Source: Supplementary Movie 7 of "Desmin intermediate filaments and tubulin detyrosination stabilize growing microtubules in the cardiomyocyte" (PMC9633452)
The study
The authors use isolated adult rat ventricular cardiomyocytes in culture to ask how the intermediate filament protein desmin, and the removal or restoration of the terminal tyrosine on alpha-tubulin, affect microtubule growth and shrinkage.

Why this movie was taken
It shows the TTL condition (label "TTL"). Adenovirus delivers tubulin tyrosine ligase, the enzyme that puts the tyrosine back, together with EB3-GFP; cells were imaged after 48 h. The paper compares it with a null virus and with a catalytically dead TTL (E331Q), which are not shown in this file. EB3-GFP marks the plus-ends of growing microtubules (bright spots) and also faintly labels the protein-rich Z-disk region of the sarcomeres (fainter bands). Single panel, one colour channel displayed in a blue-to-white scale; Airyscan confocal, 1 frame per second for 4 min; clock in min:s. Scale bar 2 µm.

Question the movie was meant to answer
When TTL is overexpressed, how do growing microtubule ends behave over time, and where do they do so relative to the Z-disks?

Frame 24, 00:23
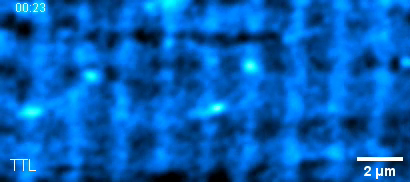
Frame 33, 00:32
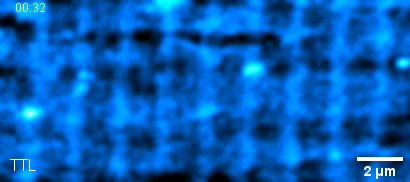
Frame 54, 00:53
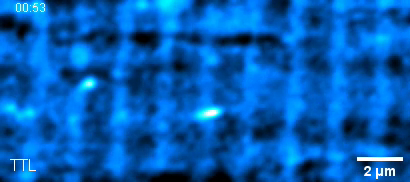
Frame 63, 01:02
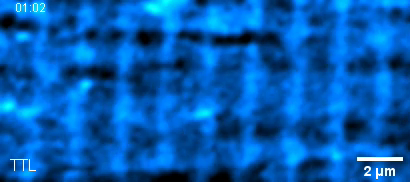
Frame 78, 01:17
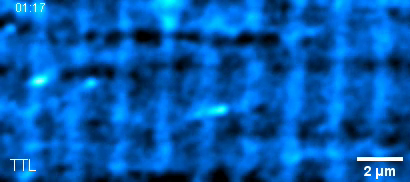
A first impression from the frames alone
Load-and-release pattern: caps are brightest and most compact while held at a Z-disk, then stretch and dim as the end moves off. Seen: the same order recurs at different ends. A compact, very bright EB3 spot forms on or near a band with little advance. It then elongates into the sarcomere as a dimmer streak or bar, and then fades. Examples are bright at 00:20-00:34 then a flat bar at 00:47; bright at 01:08 then a streak at 01:17-01:23; bright at 02:57 then elongated at 03:05 and dim at 03:11. Established: EB comets are usually larger when growth is faster, so peak brightness before movement is unexpected. Inference: an end blocked at the Z-disk may accumulate EB3-binding lattice or several bundled tips, then escape with a cap that is not replenished. The notes describe single cases but not this shared order. Alternatives are an end pointing out of plane, which looks compact and bright, and added Z-disk background. The left-hand end at 01:49, bright while moving in mid-sarcomere, is a partial counterexample.

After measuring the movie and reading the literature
Z-disk glow mostly mimics EB3 "load-and-release"
In the moving microtubule tips named as examples, the extra brightness at the Z-disk comes largely from the glowing band behind the tip rather than from a tip that loads up while held, although one truly still bright spot remains unexplained.

The first reader proposed that microtubule ends are held at a Z-disk, gather EB3 into a compact bright cap, then escape with a cap that stretches and dims. The displayed order is easy to see. As a general rule it is not supported, but my tests are weaker for stalled ends than for moving ones.

Against my reading: my first count, no EB3 maximum while slow and on a band in 26 runs, used a filter that removes stalled ends. Across all 43 tracks there are 8 by subtracted peak against 5.2 expected (p=0.095), and 5 against 5.2 by integrated EB3. So no significant excess, but not none.

Held: of four named ends, only the far disk is nearly still. The central, right-hand and upper-right tips move at 0.060, 0.071 and 0.044 µm/s at their brightest displayed moment.

Dimming: EB3-GFP also labels the bands, as the paper says. At the right-hand end the background falls from 116 to about 30 grey levels as the tip leaves. After subtraction, 6 of 6 measured episodes peak 0.39-0.91 µm off the band, and in all five with off-band points the off-band mean is higher, at four background levels. The right-hand "bar" is the tip plus the band behind it.

Order: in tracks that moved, speed leads EB3 in 15 of 18; six injected hold-and-release events all gave the reverse. The simple EB3-speed correlation (median rho 0.20) does not discriminate, since injected events also gave positive values.

Other movies: none of four has a significant subtracted excess of slow on-band maxima. Control and scramble have one in the raw signal, which subtraction removes. The lead of speed over EB3 repeats in E331Q and desmin knock-down, is marginal in scramble and absent in control. E331Q pooled medians are slightly higher on bands (74 vs 70).

Remaining case: the far-disk spot is real and still for about ten seconds. It first shifts along the band and is wide, so transverse or out-of-plane growth is as likely as a pause. The paper already shows bright pauses at Z-disks (Figs 1b, 2d).

Literature: EB3 comet length follows preceding velocity in cultured cells (PMC8606533). The source compares tip intensity between viruses (S Fig 4c; legend only, image not openable).

Verdict: for moving tips, largely a background effect on ordinary comets. Seen: band background, motion, off-band maxima, order. Untested: cause of the lag, what happens at stalled ends. Limits: blurred, display-scaled, one plane, one movie per condition.

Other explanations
1) True loading at a blocked end, then unreplenished release: about 10% as the general rule. For: far disk; 8 of 43 slow on-band peak maxima versus 5.2 expected (p=0.095); 2 of 3 released holds brighter in the hold. Against: integrated EB3 5 of 43 vs 5.2; no subtracted excess in 0/4 other movies; opposite lag order in 15 of 18 moving tracks.
2) Out-of-plane or transverse growth, for the far-disk spot only: about 50%. For: elongated along the band at f13, y shifts 61 to 65 before it stops, width about 0.5-0.6 µm versus 0.3-0.4 for the early central tip. A genuine pause is the other half. Needs volume imaging; cannot be run.
3) Several bundled tips: possible in the central track, where ends restart at one place; untestable in one channel.
4) EB3 left behind at the band: about 5%; suggested by the raw right-end frames, no separate subtracted peak.

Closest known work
PMC8606533 (opened at passages), the nearest: in cultured cancer cells EB3 comet length correlates with growth velocity in PRECEDING intervals and not in subsequent ones; best at about 2-2.5 s. Same order as here; differs in cell type, length rather than intensity, faster growth, no Z-disks.
PMC9633452 (source, opened): same movies; Z-disk pausing and Z-disk labelling by EB3-GFP; no per-track intensity-speed-position analysis seen.
Left as new: only the measurement that the impression in this movie is largely background; no new biology.

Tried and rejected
Event criterion with elongation: caught 2 of 6 synthetic events, not used. 0/26 slow-on-band count: biased by the displacement filter, replaced by the all-track count. Hold-versus-after test: insensitive, not used. EB3-speed correlation alone: not discriminating. Left-behind EB3 at the right band: no separate subtracted peak. Saturation: 0.4% of spots. Drift, duplicates, bleaching: not the cause. Background percentile: four levels, same answer. Code failures: checks. Not run: volume imaging, the null-virus cell (no such movie), MOESM2 (movie limit reached).

